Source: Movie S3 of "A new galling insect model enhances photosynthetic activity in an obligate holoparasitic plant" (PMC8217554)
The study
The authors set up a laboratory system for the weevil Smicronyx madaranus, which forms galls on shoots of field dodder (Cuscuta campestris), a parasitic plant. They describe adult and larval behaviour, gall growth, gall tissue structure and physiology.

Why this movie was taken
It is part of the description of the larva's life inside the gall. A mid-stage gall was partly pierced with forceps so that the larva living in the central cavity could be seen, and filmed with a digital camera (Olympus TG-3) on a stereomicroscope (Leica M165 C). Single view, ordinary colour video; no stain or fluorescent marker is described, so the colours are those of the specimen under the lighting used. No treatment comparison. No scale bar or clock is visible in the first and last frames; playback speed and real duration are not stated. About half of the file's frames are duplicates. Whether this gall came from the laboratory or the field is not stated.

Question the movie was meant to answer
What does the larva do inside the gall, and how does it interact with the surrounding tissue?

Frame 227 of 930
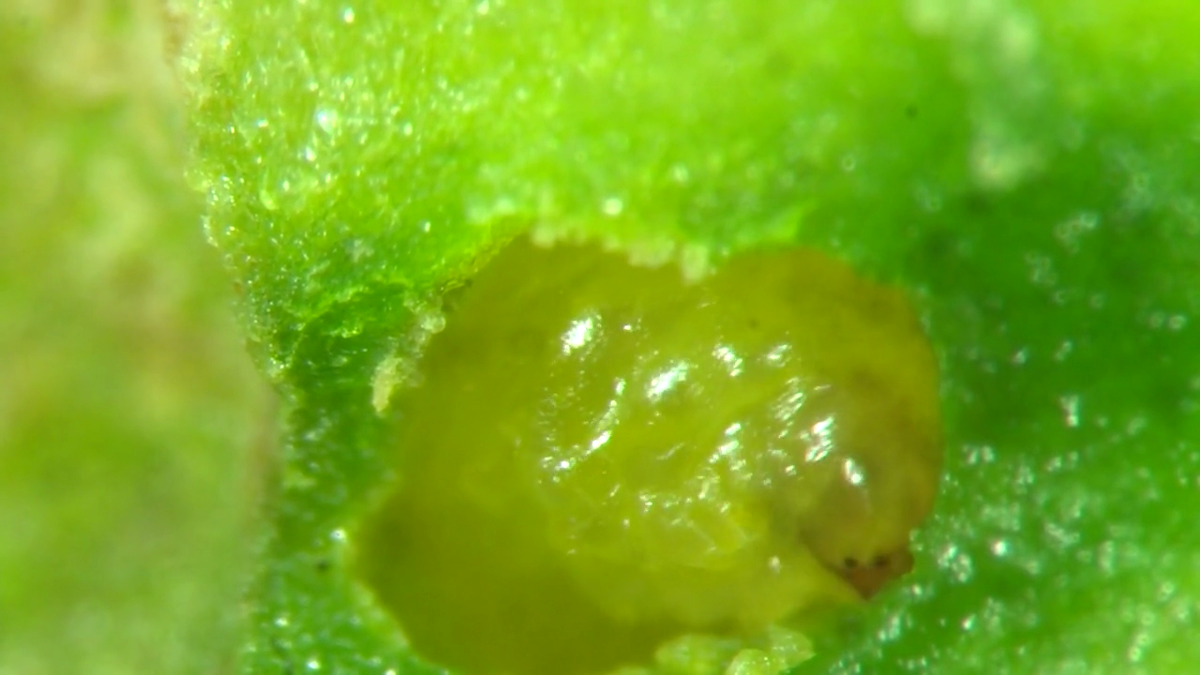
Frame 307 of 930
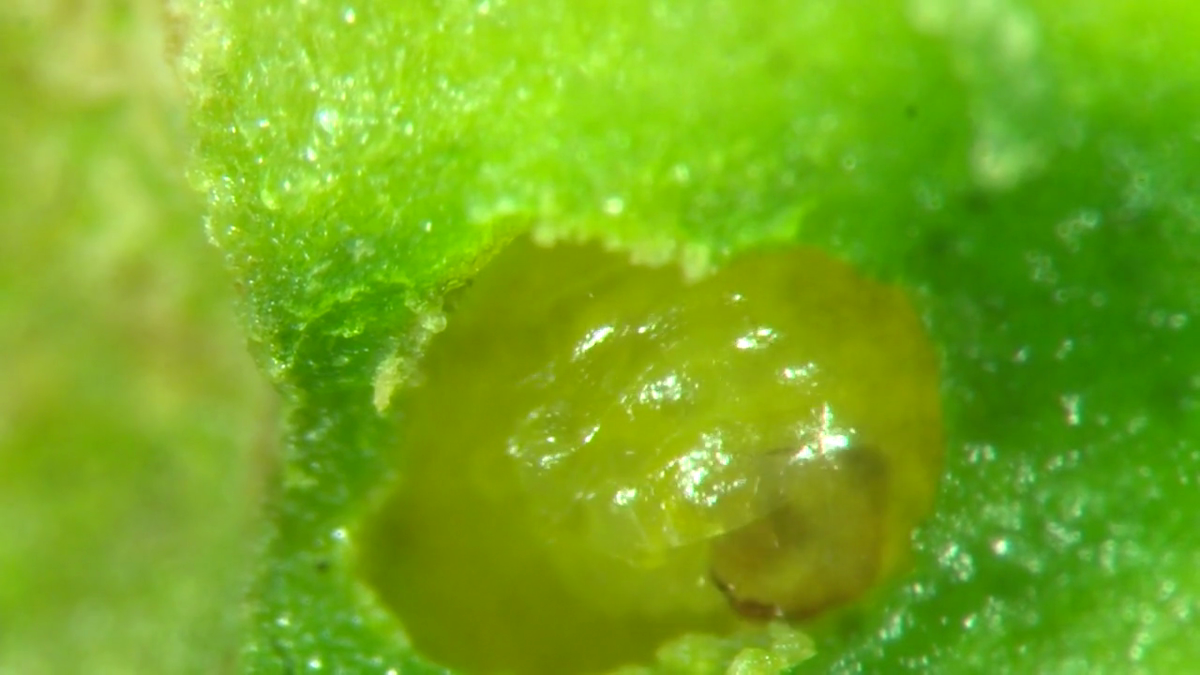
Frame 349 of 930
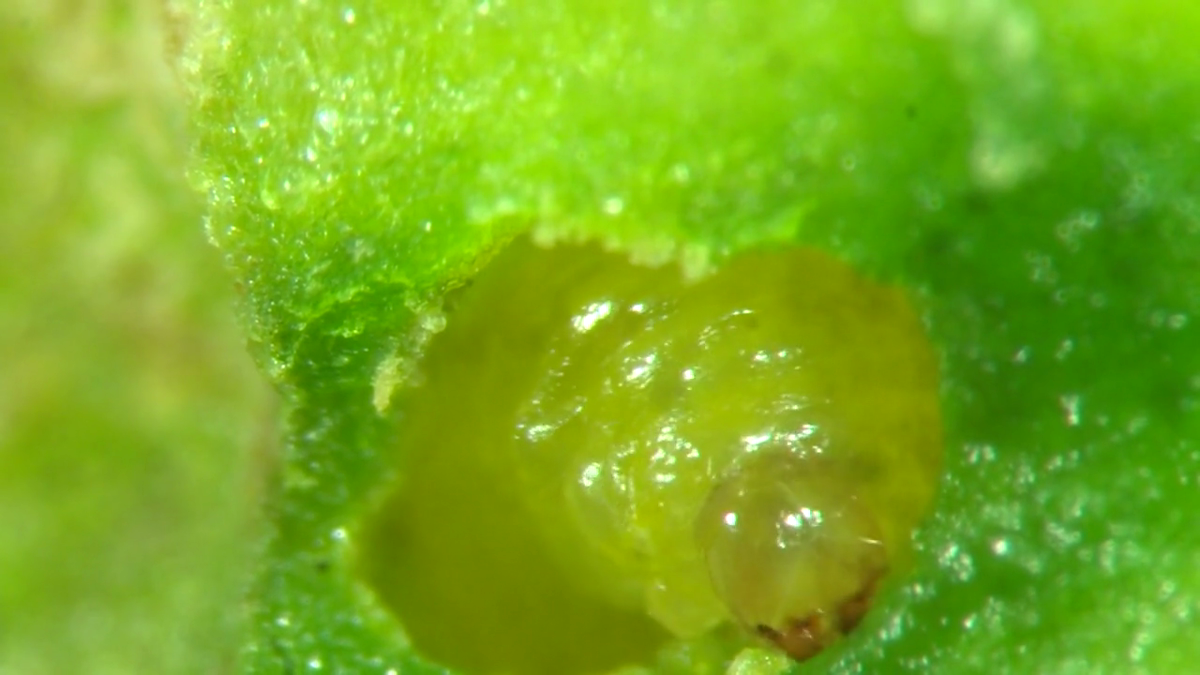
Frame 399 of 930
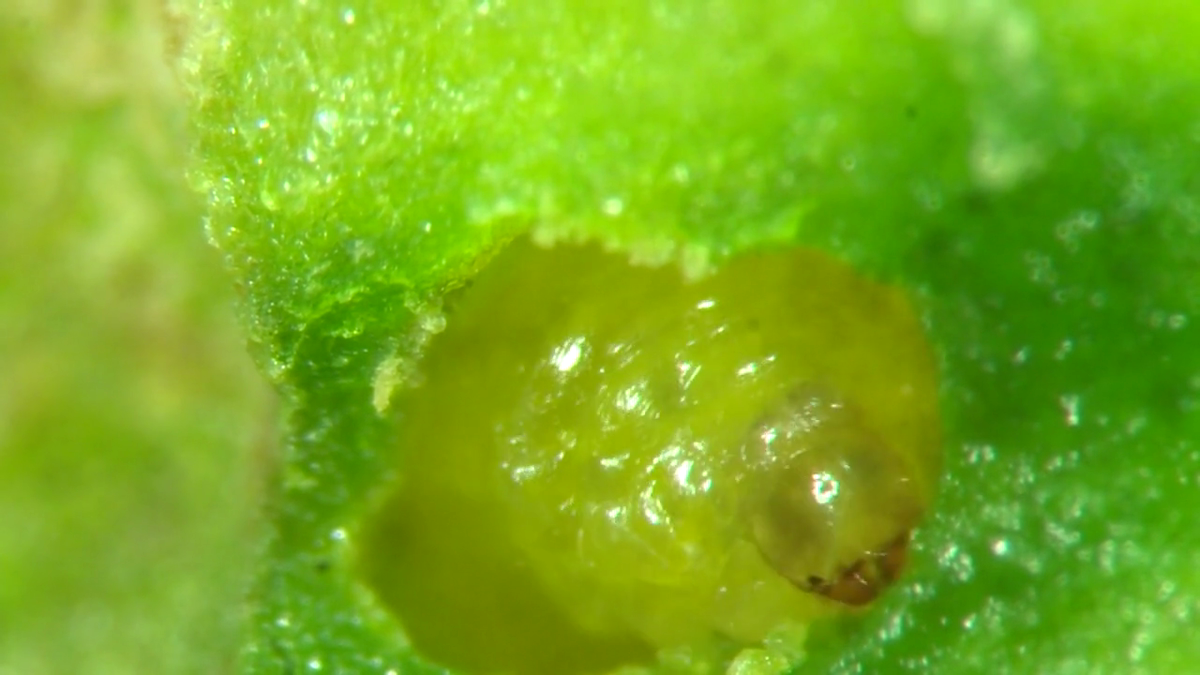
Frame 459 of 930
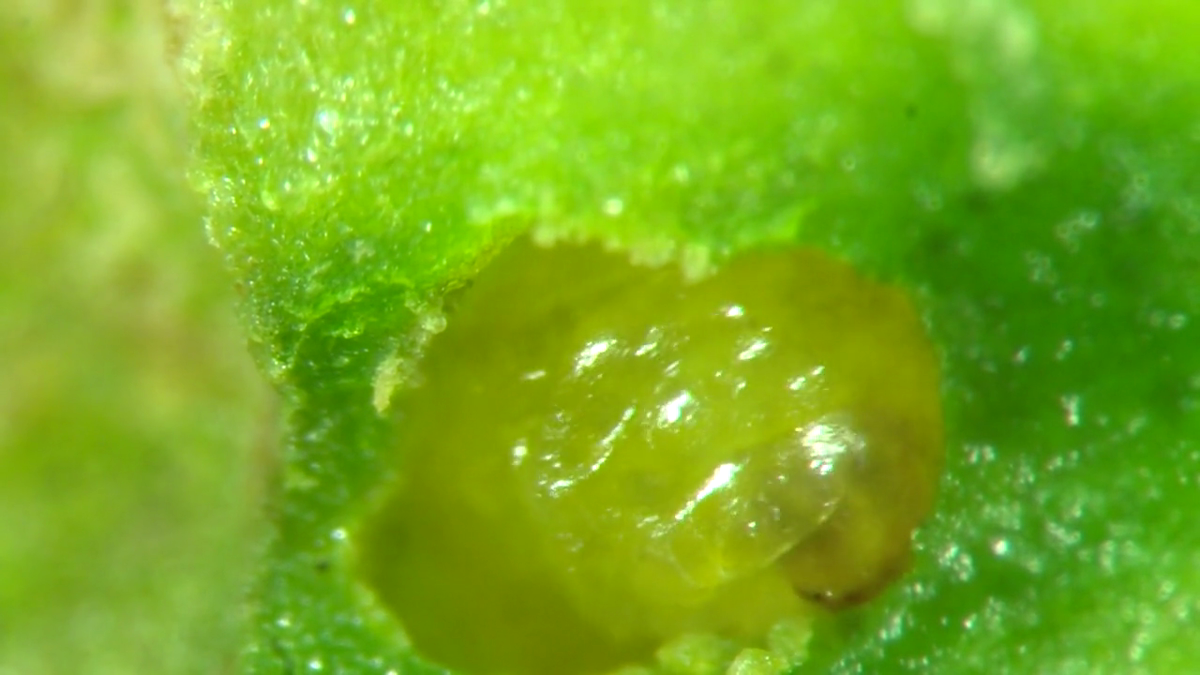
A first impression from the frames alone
The jaws grip a plant tag and pull it upright without detaching it. The jaws part astride the tag, close on it and draw it up, and at 372 it stands upright beside the mouth. This is the only episode where plant tissue visibly deforms under the jaws. The larva does not finish the piece and soon returns to the intact rim. It may prefer attached, turgid wall; it may press or drain tissue rather than cut it; or it may be clearing or testing a fragment. The choice among these is inference.

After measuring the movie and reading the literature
Larva's jaws stand up a torn tissue flap
A weevil larva in an opened gall once worked its open jaws over a small torn flap of plant tissue and left it standing up and still attached, which looks like ordinary biting at a piece the experimenters' forceps probably tore loose.

What cannot be tested comes first. The movie cannot show whether tissue was cut, swallowed or drained, whether the larva prefers attached wall, or whether the forceps made the flap; there is no mouth-side view, no gut content and no second larva. Everything below rests on one larva and one event.

A weevil larva lives in the cavity of a dodder gall and eats its lining. Here the gall was opened with forceps, and a small torn-looking flap lies on the lower cut edge from the first frame. The first reader proposed that the jaws grip it, pull it upright and leave it attached.

Most of that is visible. For the first third of the movie the flap points right and down. From frame 325 the head comes down on it, the jaws stand either side, cover it, then open wide and lift at 357-365 with pale tissue between them. By 371 the closed jaws are off it and it stands upright. It settles, still upright, and stays to the end. The flap matches its earlier look at 0.93-0.99 in the clear windows before contact and 0.72-0.84 from frame 441 on, while the lobe beside it stays at 0.96 or more. Drift is under a pixel. The body had lain beside or over the flap earlier without moving it for good, which argues against a body push.

The count is modest: of three times the head reaches the flap, one stands it up. The movie starts during the first, so its effect is only partly known.

Corrections: the jaws are parted while the flap rises, and similar yellow soft parts, probably the larva's own, are seen there without the flap. A grip is inferred; a drag is possible. The flap also shifts slightly later, and a coarse patch test on its base did not register the event. Hand outlines show no loss of area, 1,294 against 1,547 px, but turning in depth could hide a small bite. So 'without detaching it' holds for the flap as a whole only.

The best explanation is ordinary biting or exploratory feeding along the rim that took in a loose piece. The paper already presents this movie as vigorous feeding on inside tissue, and a later paper on the species repeats it. The two other movies show adults only. A real detail, mostly as described, with no new principle.

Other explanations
1. Flap dragged or swept up by one jaw, the lower mouthparts or wet adhesion as the head lifted (about 0.25). For: at 361-365 the dark inner edge of the right jaw lies along the flap's right side, the jaws are parted, and similar yellow soft tissue is seen between the jaws without the flap. Against: the jaws were over it for 10-15 decoded frames first.
2. Body push alone (under 0.05). Against: the change coincides with the jaws, and the body had lain beside or over the flap at frames 101-215 without lasting change (0.93-0.99).
3. Pressing or draining rather than cutting (about 0.06, a subtype of the main explanation). For: no visible loss. Against: no fluid, collapse or gut contents seen; the outline is not smaller; a small bite is below what can be measured.
4. Clearing or repairing the opened chamber (under 0.05). The flap is left in place; one event.
5. Preference for attached, turgid wall. Not testable: the flap is itself attached, and no alternative was offered.
6. Drift, splice or focus artefact (under 0.02). Contradicted by the stable neighbouring lobe and drift under 1 px.

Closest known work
Nearest: PMC8217554 (source, passages opened): same larva and movie, reported as vigorous feeding on inside tissue. What is left as new is one undescribed detail: a single flap stood up and left attached.
PMC10816246 (passages opened): same species; repeats that larvae feed vigorously and shows that killing larvae stops gall enlargement; no jaw-level behaviour in the passages returned.
PMC8227743 (passages opened): Smicronyx galls, inner cortex as larval food; no behaviour.
PMC10958164 (passages opened): Rhinusa weevil larvae, some gall-formers, have bifid mandibles with a cutting edge; morphology, another genus.
PMC6303051 (passages opened): a leaf-mining moth larva eats callus it induces; compact mandibles read as tissue-feeding, elongated ones as fluid-feeding; no flap handling.

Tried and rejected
Flap area by colour mask: mask reached the box edge and merged with cavity wall; replaced by hand outlines, which show no shrinkage but are affected by turning in depth. Patch matching with re-alignment: insensitive at the flap base, and the larva hides several rim patches, so it cannot show whether other wall tissue deforms. Automatic count of jaw contacts misses the light touch at about 551-583. Searches for squeezing or scraping by gall larvae and for repair of opened chambers found nothing closer; the index is open-access only, so absence is weak evidence.

